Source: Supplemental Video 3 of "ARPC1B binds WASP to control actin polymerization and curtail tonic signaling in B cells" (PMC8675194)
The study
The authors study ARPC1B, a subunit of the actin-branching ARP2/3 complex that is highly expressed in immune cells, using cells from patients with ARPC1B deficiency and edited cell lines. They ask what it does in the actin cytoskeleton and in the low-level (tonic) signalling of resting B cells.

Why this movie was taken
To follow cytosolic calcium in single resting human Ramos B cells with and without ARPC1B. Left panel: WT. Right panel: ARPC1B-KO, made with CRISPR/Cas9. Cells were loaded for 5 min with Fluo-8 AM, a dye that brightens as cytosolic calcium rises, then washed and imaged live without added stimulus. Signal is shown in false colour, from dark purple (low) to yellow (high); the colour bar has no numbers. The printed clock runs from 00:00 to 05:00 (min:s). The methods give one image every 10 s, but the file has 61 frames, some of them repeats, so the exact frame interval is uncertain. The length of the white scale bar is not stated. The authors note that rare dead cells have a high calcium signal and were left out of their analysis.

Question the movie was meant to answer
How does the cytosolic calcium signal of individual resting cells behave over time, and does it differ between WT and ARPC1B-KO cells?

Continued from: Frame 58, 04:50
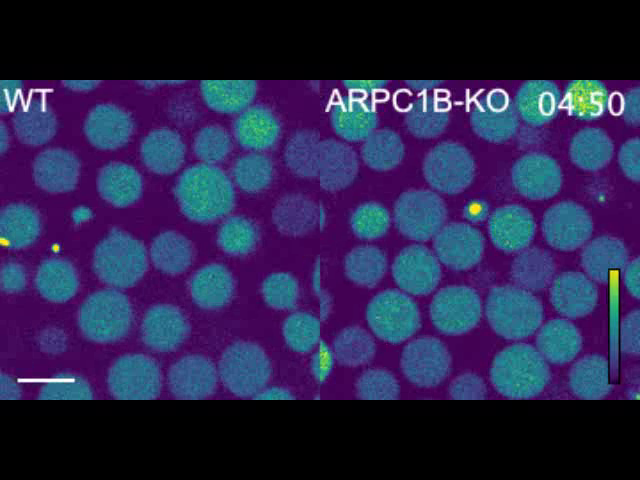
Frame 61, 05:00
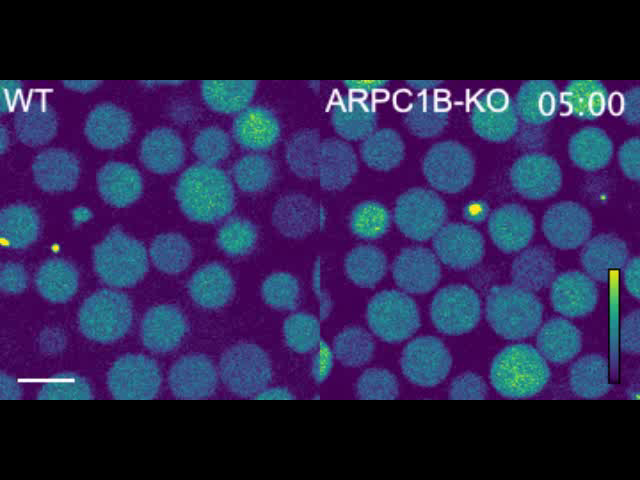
The two possible outcomes of a small calcium rise now appear side by side in ARPC1B-KO cells. The large bottom-edge cell, modestly raised at 04:50, climbs to a high level, about 60 s after its 04:00 surge, whereas a left-hand cell that was also modestly raised falls back to rest. Small IP3-gated releases therefore probably become self-amplifying only when enough receptors are primed and stores are full enough.

The cell under the panel label loses most of its surge within one 10 s step. The cell beside the saturated body sinks further, the one beside the colour bar starts another modest rise, and the small left-hand cell brightens again.

In WT, the cell that jumped at 02:30 is still raised and none surges. Over five minutes, KO cells fire often, repeatedly and mostly out of step: about three quarters of them brighten at least once by 40% or more of their resting signal, against 5 of 28 WT cells, once each. This fits ARPC1B restraining tonic signalling, probably through cortical actin and BCRs, but one field of each and calcium alone cannot prove that route.

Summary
A resting B cell keeps cytosolic calcium low by pumping it into the ER and out of the cell; tonic BCR signalling can oppose this through PLCγ2, IP3-gated release and Orai1 entry. At 00:00 both populations are mostly quiet. From 00:10, individual ARPC1B-KO cells surge without added stimulus, mostly out of step. Many clear calcium within 10 to 20 s, so their pumps work well. One cell pulses at 00:50 and surges at 01:10, 02:40, 03:20 and 04:10, with no fixed period; another, beside the saturated body, peaks at 01:50 and 02:30, then holds a plateau until about 03:20 and surges again at 04:40. Firing continues to 05:00, when the large bottom-edge cell surges a second time. WT cells mostly have higher resting signal but change less. A few pulse once (00:40 to 01:50), and one jumps at 02:30 and is still raised at 05:00. Weaker cortical actin restraint on BCRs could explain the KO firing; blocking ARP2/3 does raise BCR mobility and tonic signalling in mouse B cells (PMC6591008). Actin, BCRs and IP3 were not imaged, and actin also anchors IP3 receptors in other cells (PMC8302619), so it might act closer to the release site.

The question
The movie answers partly. Within this pair of fields, the behaviour differs clearly: 24 of 32 KO cells brighten at least once by 40% or more of their resting signal, 53 peaks in all, whereas 5 of 28 WT cells do so, once each. The KO surges at 01:50, 02:40, 04:10 and 05:00 show this best. The difference is not a higher KO baseline: at 00:00 the WT median is about 40% brighter, and although the KO resting level creeps up by about a fifth over five minutes, it stays below WT. Brightness also depends on dye loading and focus. WT is not silent (01:00, 01:40, 02:30), and several KO cells stay quiet. The study's companion movie shows similar frequent surges after 20 min of the ARP2/3 blocker CK-666, with smaller, fewer ones in its control, which makes a quirk of the KO line less likely. One field each, without replicates or ARPC1B rescue, cannot establish generality or cause.

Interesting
1. KO cells differ in how they fire: some stay quiet, some pulse briefly and a few hold plateaus. This could reflect differences in BCR level, IP3 production or ARPC1A compensation. I am confident of the pattern, not the cause. Long recordings followed by staining of the same cells for IgM and ARPC1A, plus removal of external calcium to test Orai1 entry, would help.

2. Some surges begin with a small rise (00:20, 03:10, 04:30), while other small rises fade (03:30, 05:00). This suggests a threshold for self-amplifying release; I am moderately sure, given 10 s sampling. Faster imaging with graded IP3 uncaging, or IP3 receptor inhibition, could test it.

3. Neighbouring KO cells sometimes rise close together (02:10, and the top-edge pair at 03:20 and 04:10). A released signal such as ATP could link them, but here the changes of near neighbours match no better than time-shifted traces do, so independent firing is the simpler reading. More fields, then apyrase, P2 receptor block or flow to wash away released signals, would settle it.

